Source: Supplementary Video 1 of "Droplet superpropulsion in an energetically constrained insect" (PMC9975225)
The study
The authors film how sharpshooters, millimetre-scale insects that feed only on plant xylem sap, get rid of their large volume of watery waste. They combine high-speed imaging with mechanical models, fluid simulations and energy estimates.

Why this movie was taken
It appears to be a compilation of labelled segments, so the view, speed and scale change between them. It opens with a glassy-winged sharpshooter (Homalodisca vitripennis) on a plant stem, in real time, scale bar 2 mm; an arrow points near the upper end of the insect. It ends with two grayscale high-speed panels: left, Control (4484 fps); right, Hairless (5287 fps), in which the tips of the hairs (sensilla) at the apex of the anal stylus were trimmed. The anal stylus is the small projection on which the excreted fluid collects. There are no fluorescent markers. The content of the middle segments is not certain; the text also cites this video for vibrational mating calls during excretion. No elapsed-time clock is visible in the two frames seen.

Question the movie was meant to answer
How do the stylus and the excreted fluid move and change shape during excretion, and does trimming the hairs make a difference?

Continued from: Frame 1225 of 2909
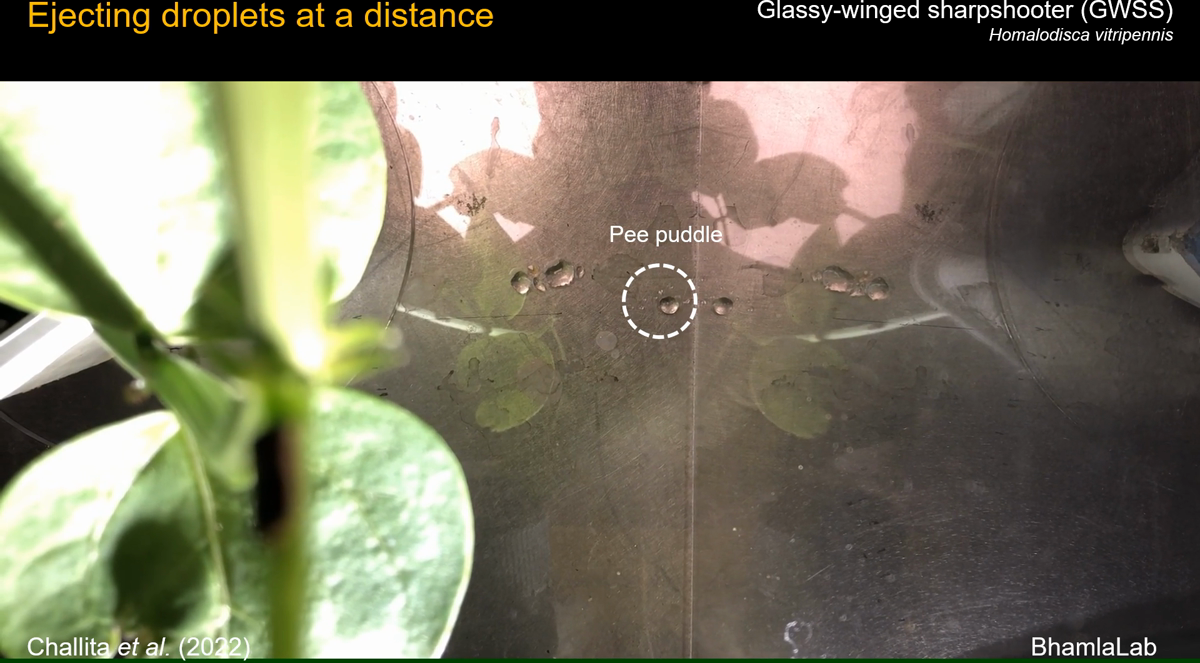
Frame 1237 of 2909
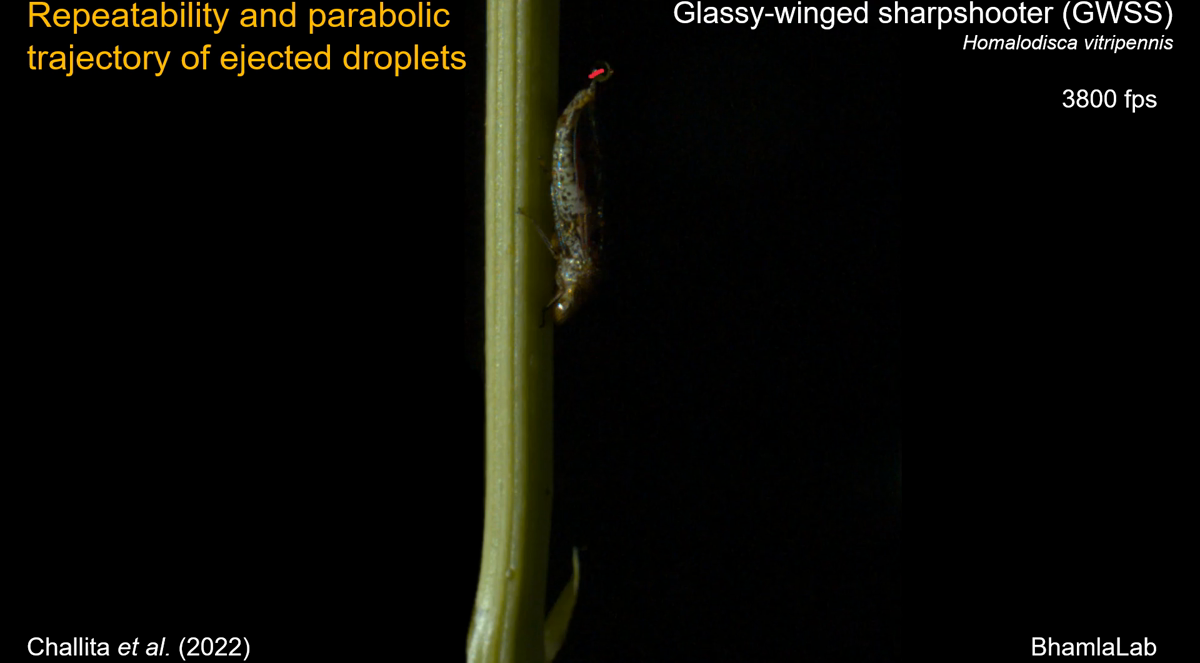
The view cuts to a glassy-winged sharpshooter at 3800 fps, so this is not a continuation of the puddle scene. The sharpshooter clings head-down to a bare stem, its abdomen tip raised and angled away from the plant, a posture that fits feeding while keeping the stylus facing open space. A faint rounded outline at the tip may be a drop. The short track drawn there spans well under 1 mm, taking the body as about 12 mm long, so it could follow a drop still moving on the stylus or one just leaving it. No free-flying drop is clear yet.

Underneath, the hindgut has probably supplied this drop, and the stylus is holding or just releasing it. Once free, the drop should follow an arc set by launch speed, angle and gravity, with some air drag. Similar arcs from successive throws would suggest that each load-and-release cycle delivers a consistent push, which the puddle could only hint at.

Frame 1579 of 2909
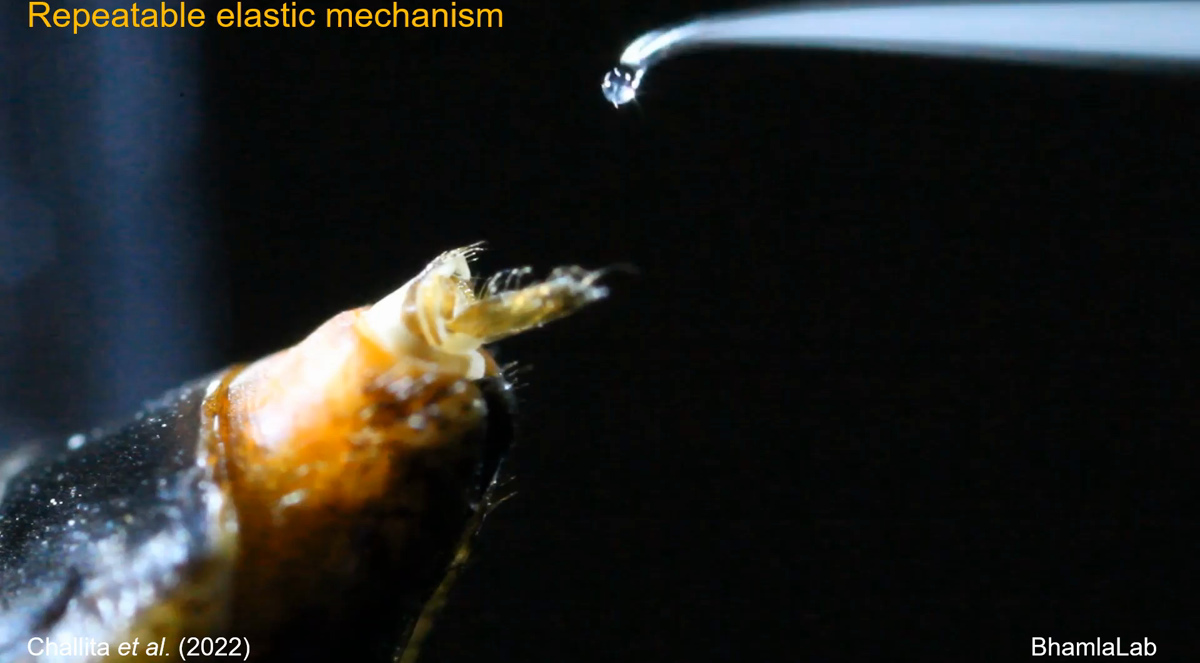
The glassy-winged sharpshooter throws one drop after another along nearly the same arc, which upgrades the puddle's inferred throwing to observed ejection. The drops themselves can be seen at the head of their tracks just after launch. Four are followed out of view and a fifth almost to the edge, all from the raised abdomen tip. Taking the body as about 12 mm long, drops rise about 0.5 mm, then fall some 3 cm while travelling about 1.2 cm out from the tip, implying a launch near 0.17 m/s. Sideways reach differs by only about 10%. The first four throws become successively shorter, but the fifth is longer again, so this is scatter between cycles rather than a steady decline, perhaps from drop size or loading.

Gravity also sets the clock: the drops' downward acceleration implies that each movie frame covers about 1.2 ms, four to five camera frames. This clip therefore skips frames, and my one-to-one timings for the blue-green insect may be too short.

The view then cuts to an abdomen tip with its hair-tipped stylus projecting and a fine bent probe nearby. The probe may be used to deflect the stylus and test whether passive cuticle springs it back, but no contact is visible.

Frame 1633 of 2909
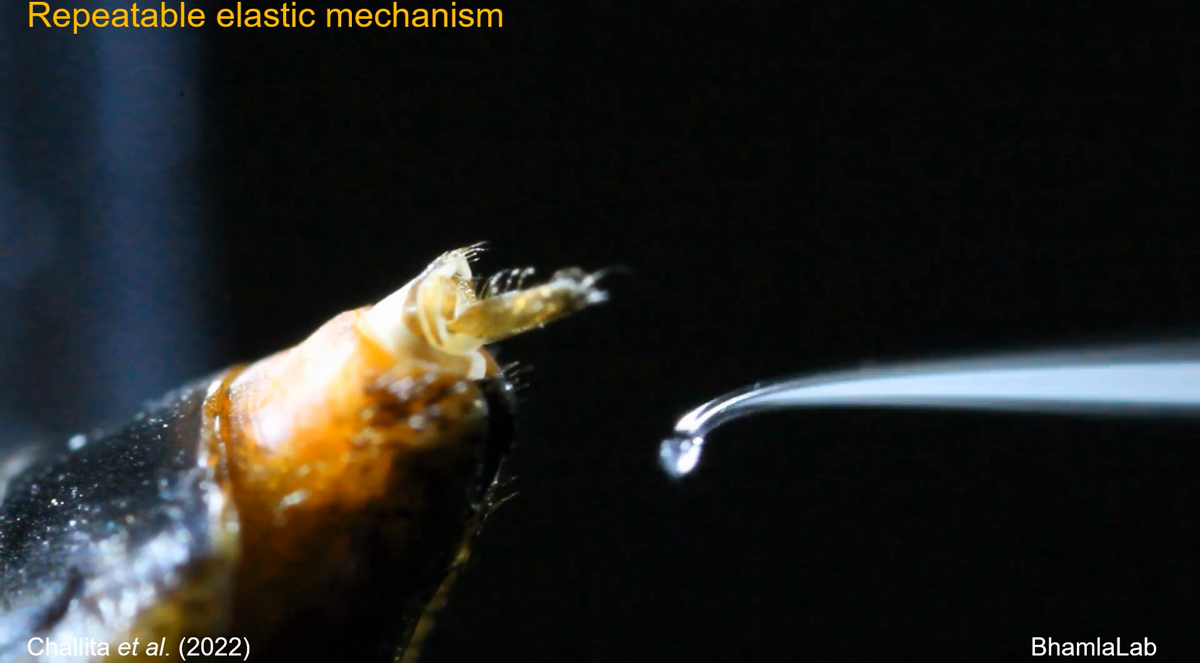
The anal stylus behaves like a sprung hinge. The probe sweeps down onto it and folds it through roughly 60° about its base, and within five movie frames of the last contact the stylus is back at its original angle without visible lasting bend. A second sweep then catches it near the hair-bearing tip, folds it by about as much, and again it recovers within five frames. The abdomen tip dips slightly during the first push, so some force reaches the body.

Most of the bending is at the base, which probably has flexible cuticle between stiffer parts; the authors' micro-CT scan labels hard and membranous pieces there, and a muscle. In other insects such joints often contain resilin, a rubbery protein. The extended rest position fits the blue-green insect's stylus pointing straight back after its throw, and suggests that muscle must hold it bent during loading.

This supports elastic recoil but does not measure stored energy or show a latch. The insect's state is unknown, so a muscle reflex remains possible, and the return is too fast to time here.

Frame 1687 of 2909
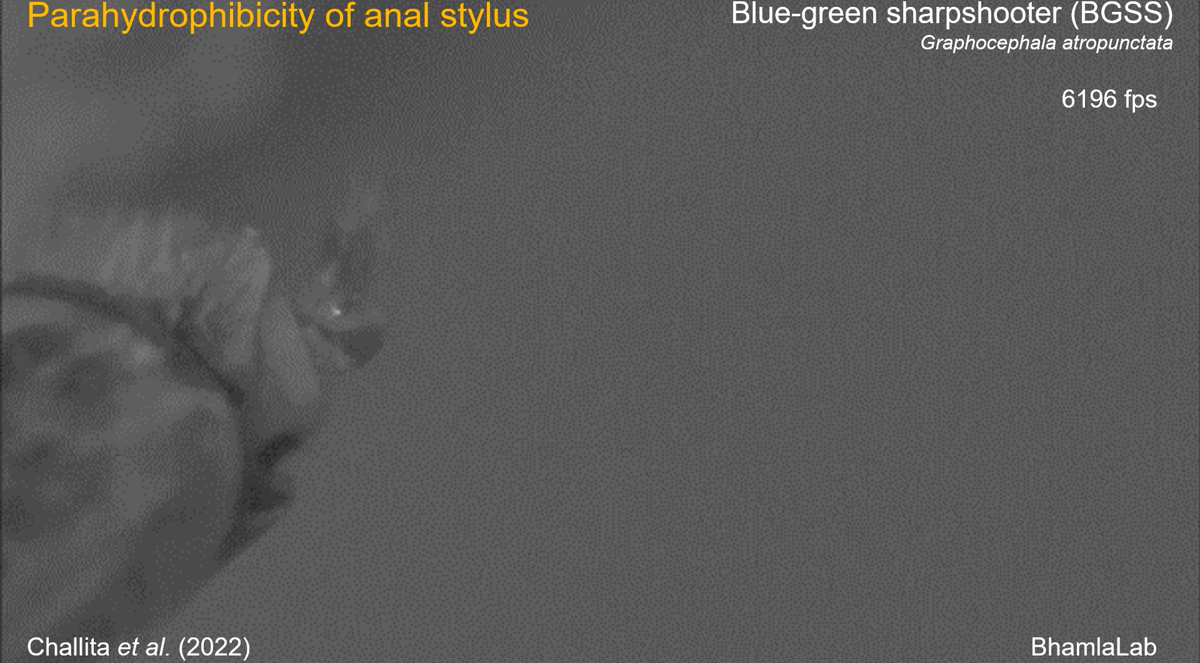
The probed stylus recovers from two more visible pushes, one with the probe partway along it and one near its hair-bearing tip. It folds by roughly 30° and then over 50°, and each time is back at or very near its resting angle within five movie frames, under 0.2 s if played in real time near 30 frames per second. The shaft stays nearly straight while the base turns, which strengthens the hinge reading. Repeated recovery without obvious lasting bend favours elastic cuticle, but still does not exclude a reflex or show how fast the stylus recoils. The clip does not name the species.

The movie then cuts to a blue-green sharpshooter's abdomen tip at 6196 fps, captioned for parahydrophobicity: water beads up on the surface yet sticks to it. Such wetting would suit the stylus, keeping a drop compact but attached during loading, as the earlier round bead suggested. In the glassy-winged species the stylus carries long mechanosensory hairs and masses of brochosomes, tiny secreted granules [PMC3127388]; such a coat probably contributes. A bright point near the tip may be a small drop or only a glint, so neither beading nor adhesion is demonstrated here yet.

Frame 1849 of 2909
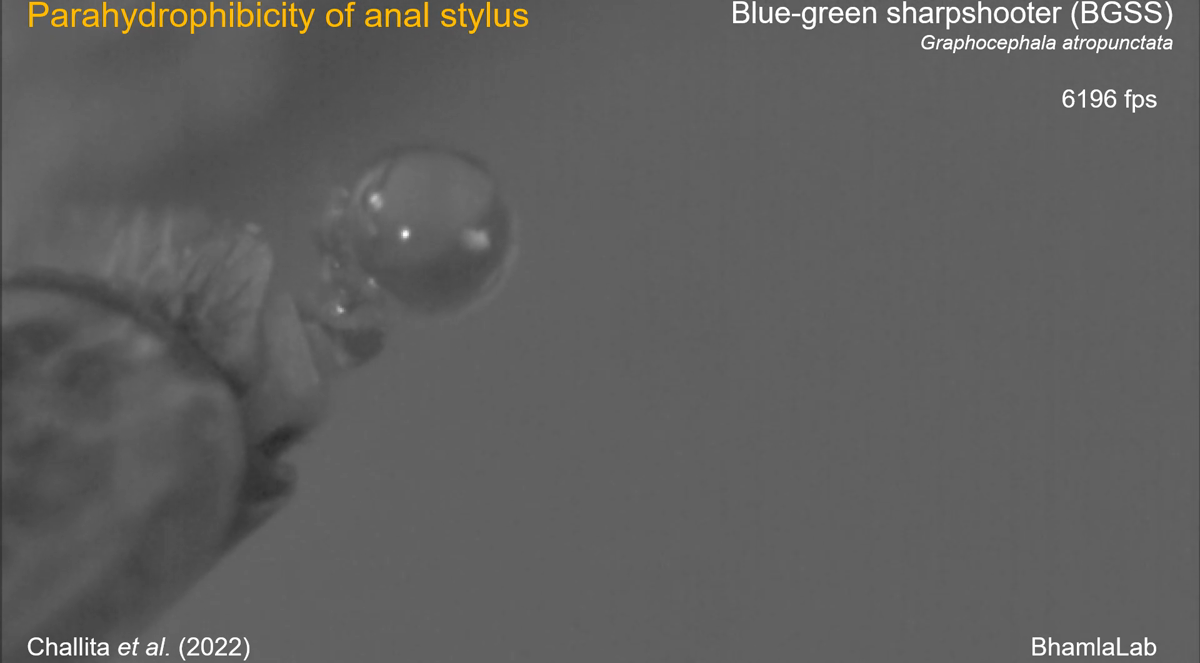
The blue-green sharpshooter begins a new drop on an apparently empty stylus, and its hindgut seems to deliver water at a nearly constant rate. After a still first half, a shallow bulge appears along the stylus's outer side and rounds into a bead that keeps widening. If the bead is a sphere, its volume rises by similar amounts in equal times, with no obvious pulses. That growth takes about 13 ms at one camera frame per movie frame, or longer if frames were skipped.

The drop stays nearly round on a narrow contact rather than spreading along the cuticle, so the stylus repels water strongly. Yet the drop stays attached at the side without sliding off, consistent with the captioned stickiness, though nothing has tried to detach it. Waxy cuticle and hairs probably set this balance. The stylus may lean slightly toward the body, but the drop partly obscures it.

The earlier bright point stays at the stylus base, so it was probably a glint rather than the starting drop.

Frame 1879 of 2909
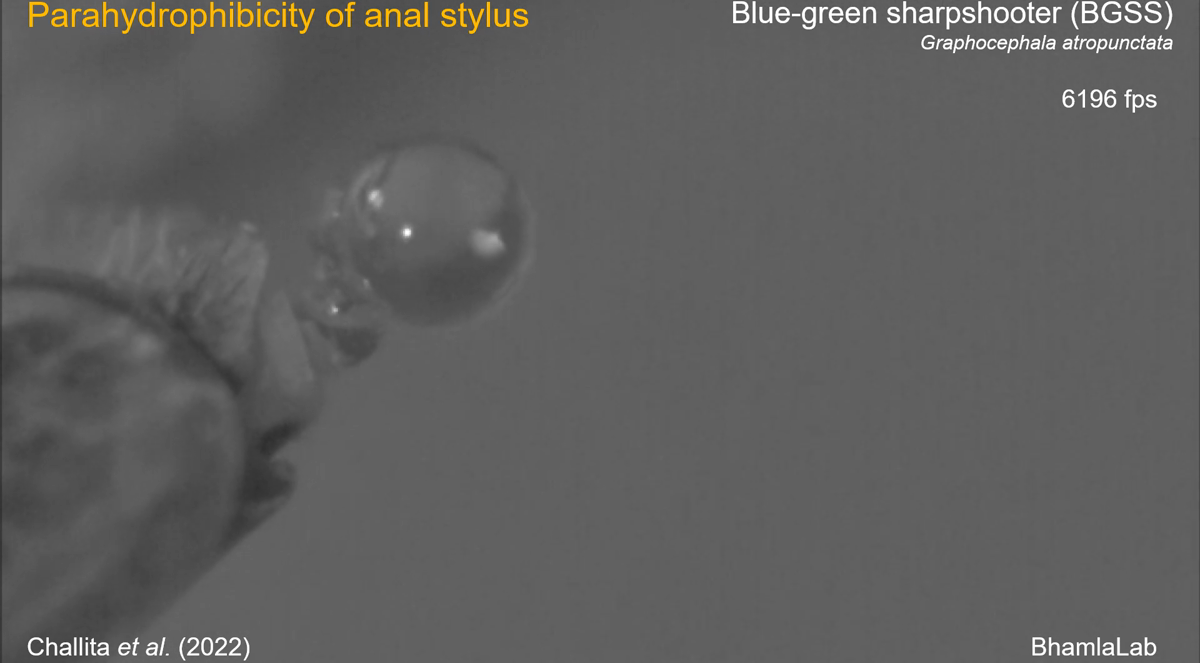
The blue-green sharpshooter is still filling this drop, with no sign yet of loading or release. The bead widens by roughly 10–15%, so its volume rises by a third to a half if it is spherical. At one camera frame per movie frame, that takes about 5 ms. This is close to what the earlier filling rate predicts, so the hindgut is still delivering water at a similar rate.

The drop grows mainly outward, away from the body, while its inner side stays against the stylus. Its contact with the cuticle therefore seems pinned: added water swells the bead instead of wetting more surface, as expected for a repellent but sticky stylus. Holding a growing drop through filling supports adhesion better than the first appearance did, although nothing yet pulls on it.

The bristled abdomen tip stays still and the stylus base barely shifts for nearly the whole interval, so outflow needs no visible abdominal squeezing; any gut muscle activity remains hidden. Only at the very end do the base and the bristled tissue beside it start to move slightly toward the body.

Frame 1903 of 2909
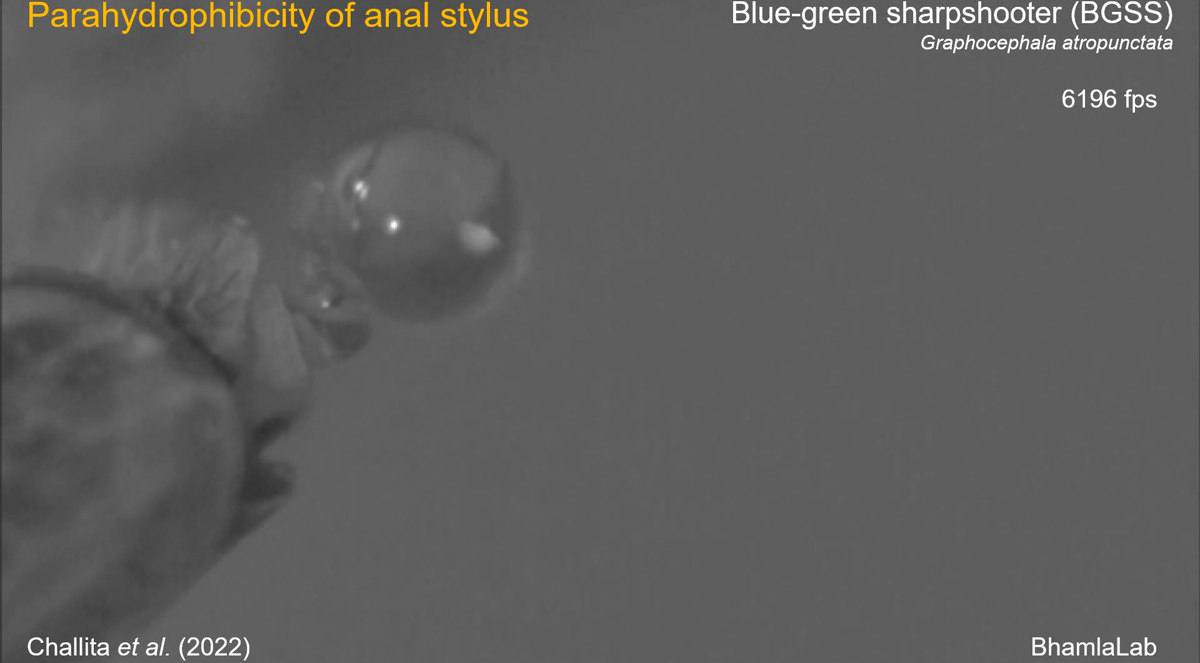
The stylus and the tissue at its base now move toward the body in jerks while the hindgut keeps filling the drop. The drop shifts toward the body even though the bead widens about 7%, so growth alone cannot explain its movement. The shift is largest at the drop, smaller at the stylus base and smaller again in the bristled tissue beside it, while the abdomen proper stays put. That gradient fits rotation about the abdomen tip, probably muscle-driven, with the terminal segment taking part as well as the stylus hinge.

The motion is not a smooth turn: it advances, pauses and partly reverses. It could be loading, more room being made for fluid, or the start of a shaking movement; no release follows here. At one camera frame per movie frame, it takes about 4 ms. The volume gain, roughly 20–25% for a sphere, is close to that expected from steady outflow.

The drop travels with the stylus without visible slipping or flattening, so its contact survives jerky movement. That adds support for adhesion, but it is a weak test compared with a throw.

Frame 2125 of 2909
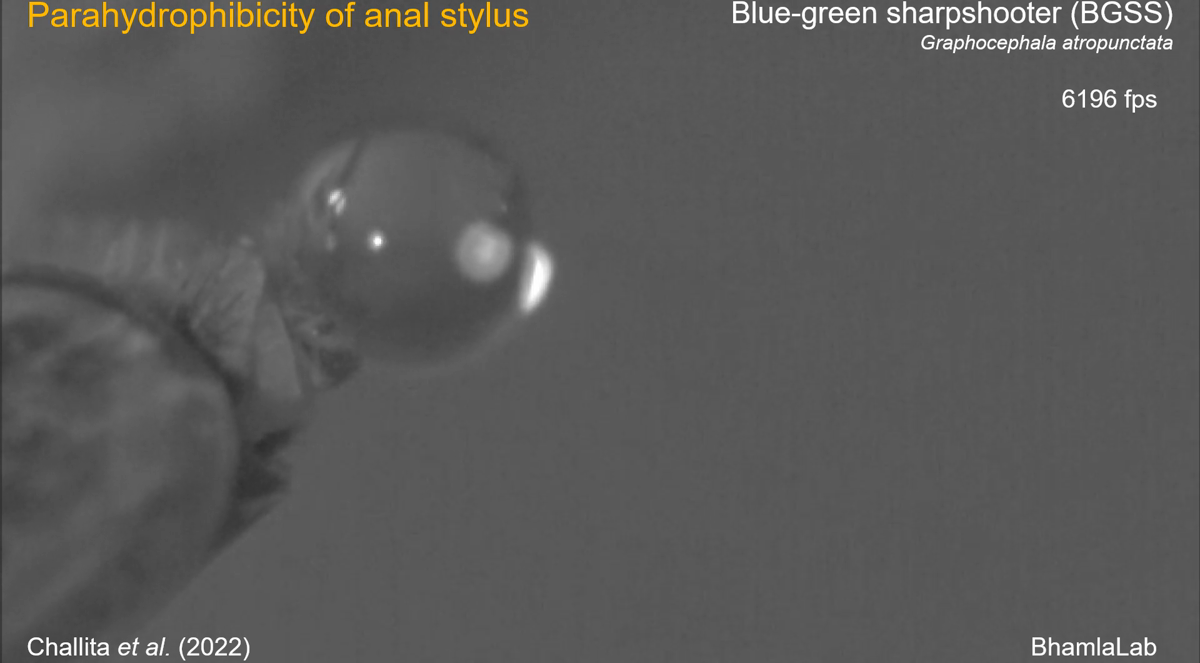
The blue-green sharpshooter shakes its stylus and drop back and forth, then holds the drop almost still. In roughly the first third the drop swings toward and away from the body several times, by up to about a sixth of its own width. The stylus base and bristled abdomen tip move with it by smaller amounts, while the abdomen proper stays fixed. The shaking dies away, leaving the tip at a lower position, and the stylus then creeps smoothly toward the body until it nearly stops. Muscles at the abdomen tip probably drive the shaking. The paper cites this video for vibrational mating calls during excretion, so it may be signalling; a failed release or a drop wobbling on a springy base would look similar.

Filling continues meanwhile but slows. The drop ends about 20% wider, so its volume rises roughly 1.8-fold if spherical, over 36 ms at one camera frame per movie frame. Most of this comes during and soon after the shaking, so my constant-outflow reading holds only for early filling.

The drop stays attached, nearly round and without visible sliding through repeated jolts. That is a much stronger test of grip than still filling, and supports the captioned mix of repellence and adhesion. No release occurs, and the bright outer crescent is probably reflected light rather than a second droplet.

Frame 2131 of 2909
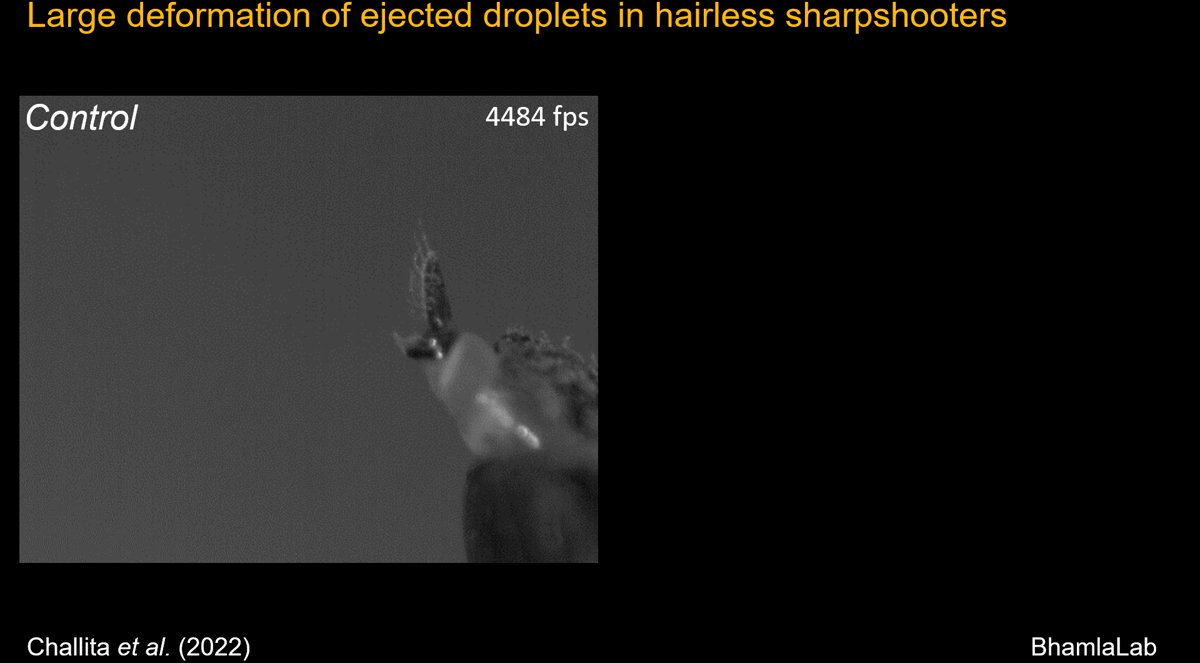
The view cuts to the untrimmed control insect at 4484 fps, so the blue-green sharpshooter's held drop is never seen released here, and its grip is not tested against a throw. The control's stylus stands clear of the abdomen with its fringe of hairs intact and no drop on it, so the insect is between ejections or about to start filling. A short pointed flap diverges from the stylus at its base; the anal opening probably lies between the two, where the hindgut's water would emerge. The pale segment beneath may include the flexible cuticle that lets the stylus hinge.

The hairs extend the stylus beyond its stiff shaft, so they could support the drop and spread the push during launch. If so, trimming them should concentrate the force and distort the drop more, as the caption claims. They might also sense drop size, since they are sensilla. Neither role is shown yet, and no trimmed insect has appeared for comparison.

